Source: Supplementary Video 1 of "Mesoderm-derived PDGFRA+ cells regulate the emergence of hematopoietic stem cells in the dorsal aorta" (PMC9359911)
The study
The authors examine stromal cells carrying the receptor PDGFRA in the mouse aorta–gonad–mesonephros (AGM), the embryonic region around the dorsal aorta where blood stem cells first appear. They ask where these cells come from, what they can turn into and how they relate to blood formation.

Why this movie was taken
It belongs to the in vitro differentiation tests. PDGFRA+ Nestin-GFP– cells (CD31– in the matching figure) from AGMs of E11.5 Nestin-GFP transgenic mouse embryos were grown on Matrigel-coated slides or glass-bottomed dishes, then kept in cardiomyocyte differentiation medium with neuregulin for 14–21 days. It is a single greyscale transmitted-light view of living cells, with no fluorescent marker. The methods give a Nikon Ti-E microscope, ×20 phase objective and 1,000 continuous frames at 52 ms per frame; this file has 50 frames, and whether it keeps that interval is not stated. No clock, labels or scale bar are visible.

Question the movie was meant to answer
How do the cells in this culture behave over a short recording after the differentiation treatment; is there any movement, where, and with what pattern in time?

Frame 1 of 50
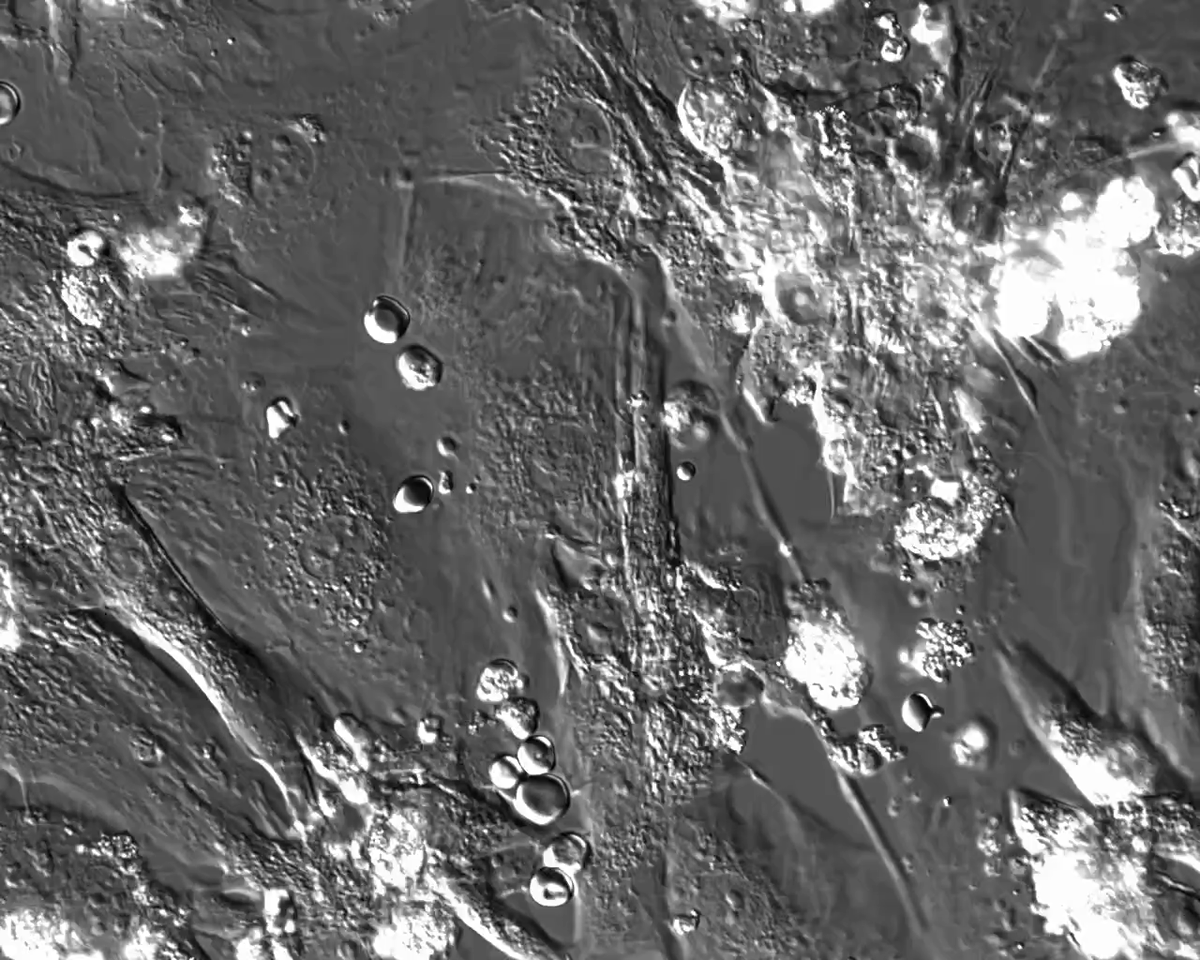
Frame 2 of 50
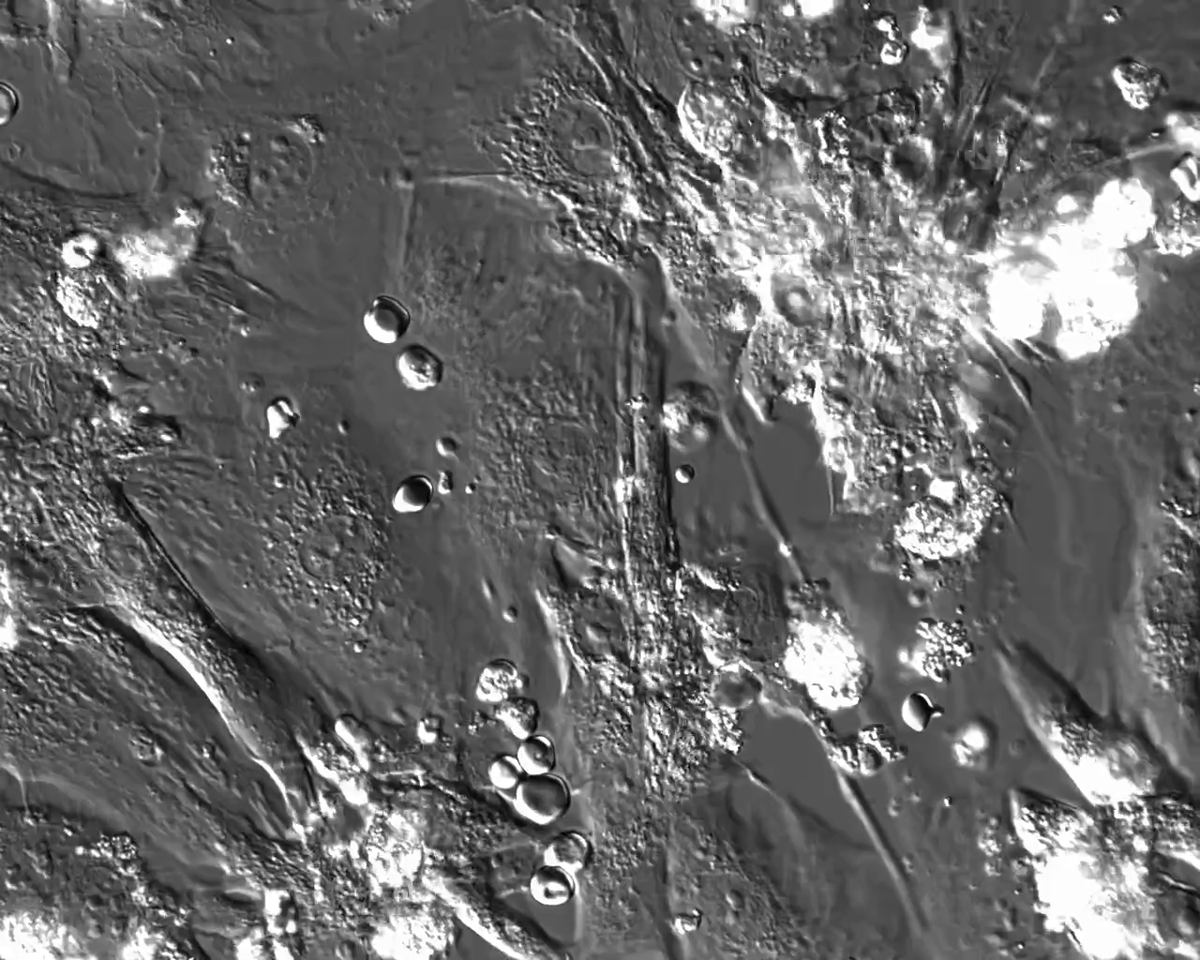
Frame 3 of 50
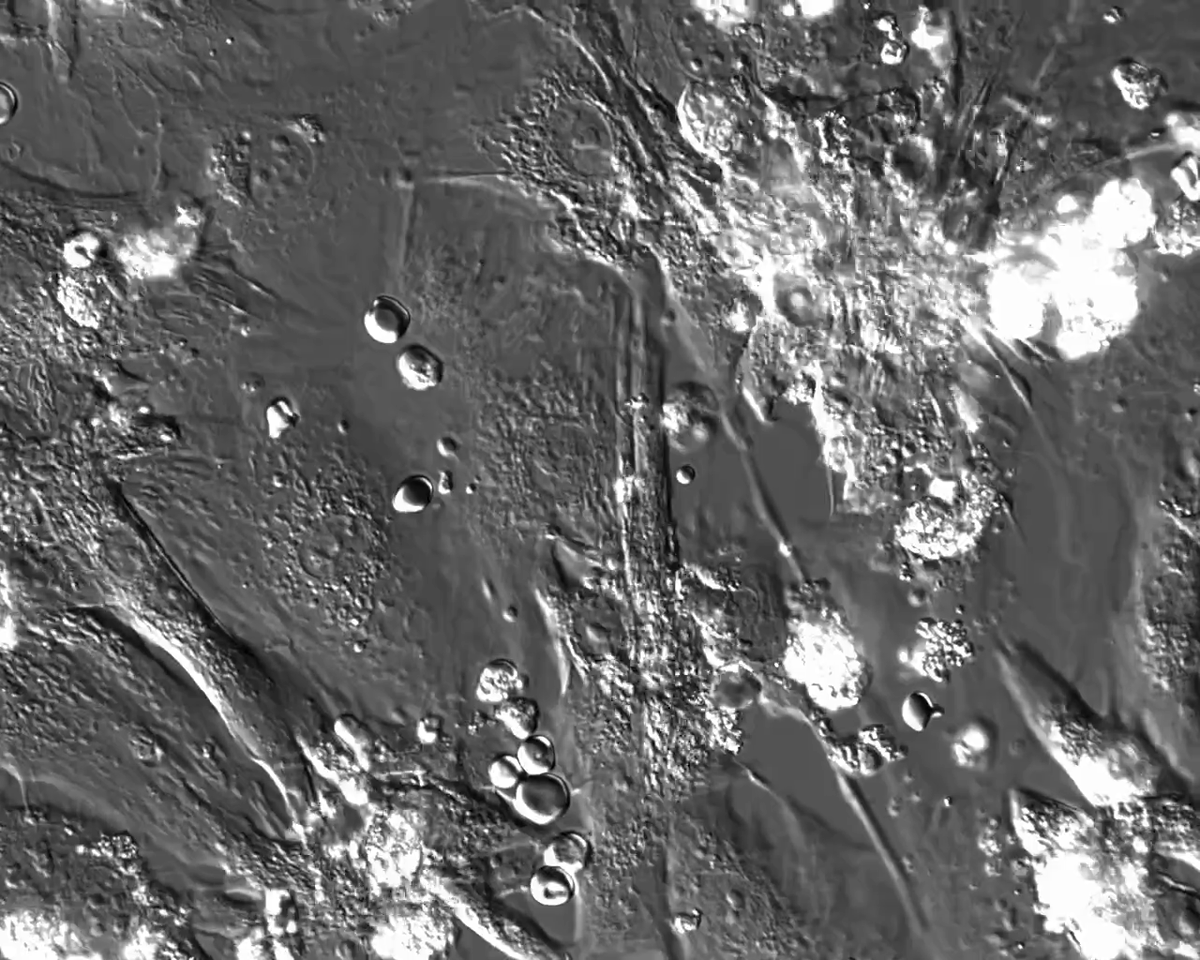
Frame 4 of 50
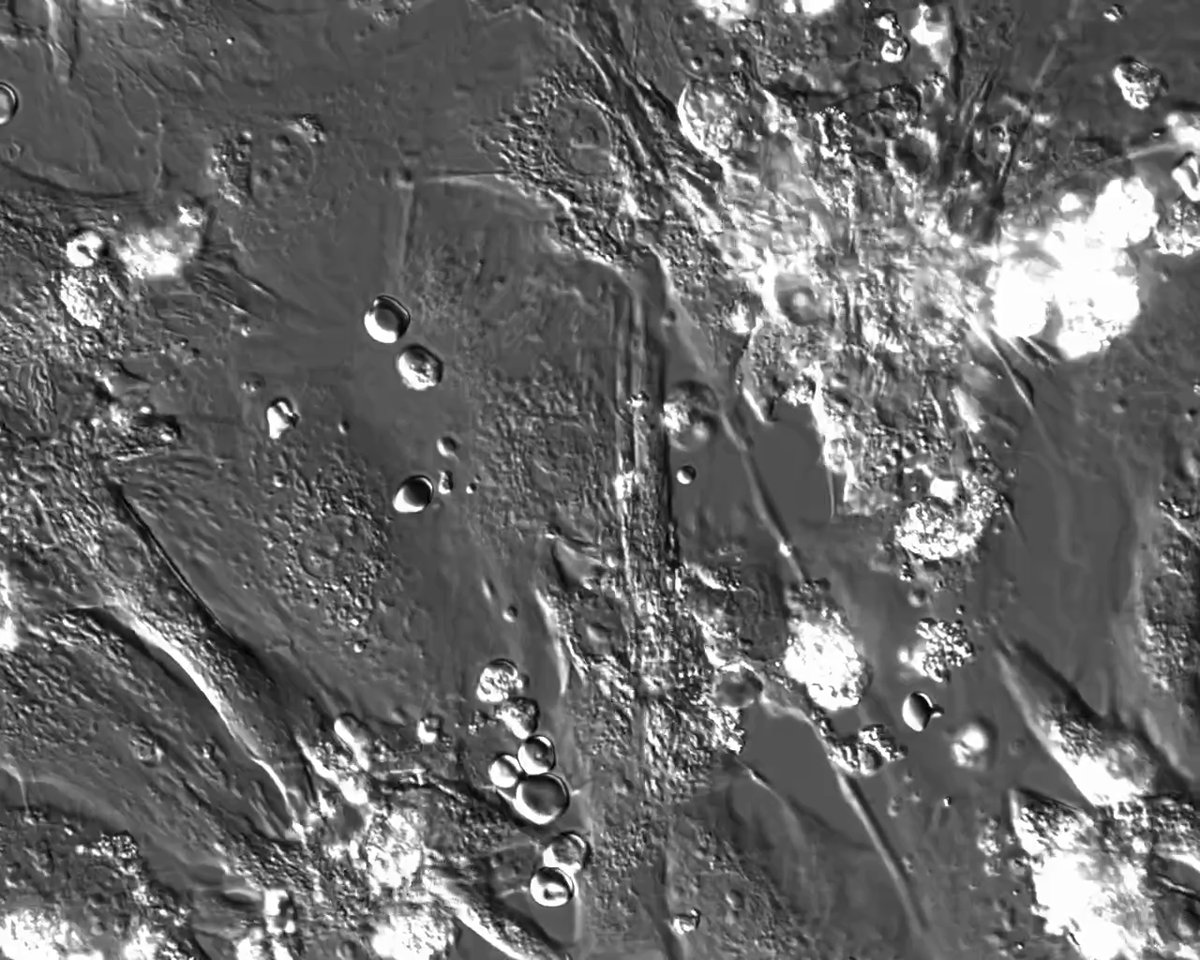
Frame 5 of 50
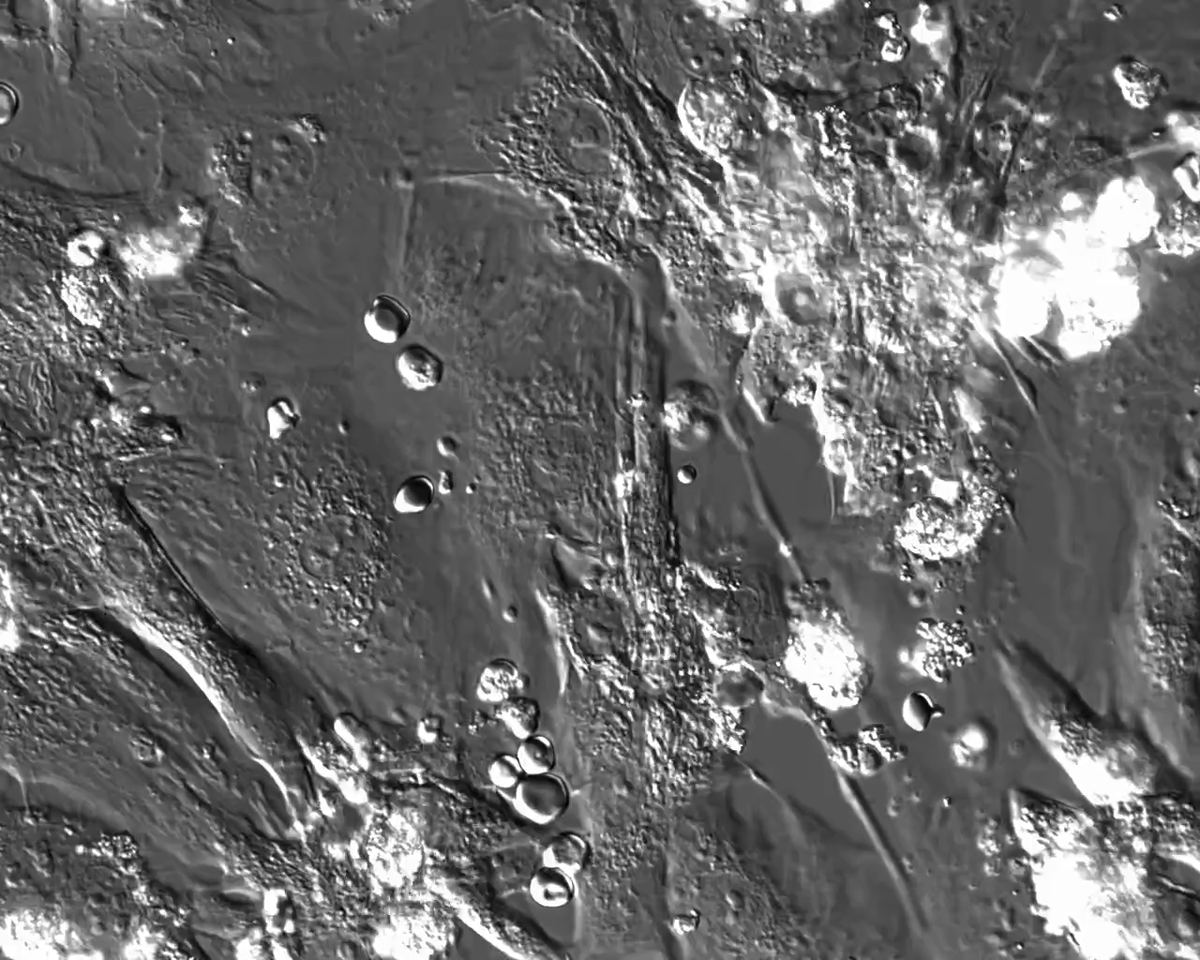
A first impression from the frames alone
Very stable 4.5-frame rhythm whose true rate depends on an unknown interval. The kymograph repeats its pattern every nine frames and onsets alternate five and four frames apart through ten cycles, with no visible drift in rate. At 52 ms per frame this is about 4.3 beats per second, fast for immature cells. The methods give 1,000 frames and the file has 50; if every twentieth frame was kept, the interval would be about 1.04 s and the apparent cycle about 4.7 s, or an alias of a faster beat. These readings suggest different biology: fast cardiac-like pacing or slow smooth-muscle-like contraction. Stability is seen; the rate and hence the phenotype are inference.

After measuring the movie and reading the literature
Steady heart-cell beating, true speed not recorded
In one short clip the cultured cells twitch with a steady rhythm of one beat every 4.5 frames, but the file carries no clock, so the true speed, perhaps about four beats per second, cannot be confirmed.

What could not be tested comes first: there are no original timestamps, drug responses or second field, so the beat rate and cell type remain inference. The only other movie is a rendering of a plug.

The rhythm itself is real. In this one field, motion converges on the crowded patch, and 7 of 7 moving regions share the frequency, though two fit poorly. From frame 6 to 50, about ten cycles, the period is 4.5035 frames (R2 0.995) with 0.9% timing scatter on steep-slope frames; region-level and intensity-based estimates are noisier, 1.7-7%. As two beats take almost exactly nine frames, alternating four- and five-frame gaps are a sampling effect.

"No visible drift" needs correction. Frames 2-5 run ahead of the later rhythm in 20 of 20 estimates from the five well-fitted regions; raw pixels agree for frames 2-4 but not 5. One interval was about 5% longer, or one frame was mistimed. A single event cannot tell.

Can pixels constrain the rate? Partly. Contraction takes 0.185 cycle, relaxation 0.418, which disfavours a time-reversed alias. Hidden beats between frames would need below 1% beat-to-beat variation over some 60 beats, against below 2% over eleven without them, in simulations; that is a modest difference. Quiet-area granules shift only 0.25-0.30 pixel, but they were picked in still areas, and beating tiles drift more. Against a short clip, one of seven debris objects drifts about 8 pixels. And 256 beats per minute exceeds typical mouse cultures: 59 bpm, 1.3-1.7 Hz; single cells reach 0.12 s intervals. Keeping every second to fifth frame, which the first reader did not list, would give ordinary rates and is not excluded.

My commitment: cardiac-like beating at the stated 52 ms, 50%; modest thinning, 28%; twenty-fold thinning with hidden beats, 15%; slow smooth-muscle-like contraction, 4%; pacing or artefact, 3%. The first reader was right that the rate is unproven; the smooth-muscle alternative is weak but not excluded.

The paper labels this video beating cardiomyocytes and shows one alpha-actinin image from matching cultures. I found no rate, waveform or regularity in the text searched, the figures viewed or the peer-review file; the statistics supplement was not opened. Spontaneous beating from stromal or PDGFRA+ cells is known. What remains is a caution about missing timing, not a new biological finding.

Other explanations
(a) Moderate thinning (every 2nd-5th frame), 0.9-2.1 Hz: about 28%. FOR: usual culture rates; same waveform. AGAINST: nothing says so. Not listed by the first reader; no test here separates it from 52 ms.
(b) Every 20th frame with hidden beats (k=1, 1.17 Hz): about 15%. FOR: ordinary rate; the drifting fragment. AGAINST: per-beat CV must be below 1% (0.5% fits, 1% does not) over some 60 beats, against below 2% over 11 beats without hidden beats; this is only a modest discrimination and rests on a simulation built from the fitted waveform; still granules.
(c) Every 20th frame, no alias, 4.7 s smooth-muscle-like cycle: about 4%. FOR: sister cultures make smooth muscle (Fig. 1g vi). AGAINST: near-still granules over a supposed 47 s, cardiac medium, alpha-actinin staining in a separate culture image. No smooth-muscle or cardiac stain was done on this field as far as shown.
(d) External pacing: about 2%. FOR: low scatter. AGAINST: none mentioned; the long first interval. Not directly tested.
(e) Stage vibration, looped or duplicated frames: about 1%; local convergent flow, quiet areas, and no identical frames speak against.

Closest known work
Nearest: PMC9359911 (opened, source) reports this beating and gives no rate that I found. Left as new: only the frame-based measurements, i.e. period, waveform order and the early shift. PMC8178324 (opened): video of mouse primary cardiomyocytes, mean intervals 0.12-5.3 s for single cells, 1.25 s for clusters; same measurement, different cells. PMC7810870 (opened): adult mouse adipose stromal cells becoming synchronously beating cardiomyocyte-like cells; similar conversion, different tissue. PMC5444692 (opened): PDGFRA+ progenitors from mouse germline stem cells beat spontaneously; same marker, different origin. PMC9866089 (opened): embryonic mouse cardiomyocytes 59 bpm, CAR-deficient 96. PMC6042741 (opened): mouse ES-derived ventricular cells 1.3-1.7 Hz, slowed by ivabradine and ryanodine. PMC5744947 (opened): mouse ES-derived foci 50-70 bpm, over 100 with Map3k7, room temperature. PMC9541716 (opened): beat variability in murine cultures over minutes, far longer than this clip.

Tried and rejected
Looped/duplicated frames: none identical. Time-reversed alias: would make contraction slower than relaxation. Internal clocks: granules suggest a short clip but are selected for stillness; of seven debris objects one drifts about 8 px, three about 1-2.6 px and three 0.3 px or less, inconclusive because tethering and flow are unknown. A coarser intensity phase estimate gave larger scatter (0.044 cycle), partly from flat parts of the waveform and the shifted first frames; reported as it went against the claim of very low scatter. Inter-region delays as a clock: most regions 0.36-0.43 cycle, bottom-left 0.50 at low amplitude, too mixed with waveform shape to time. Container metadata: only PNG frames available. Searches for AGM-derived beating cells returned only the source paper as relevant.

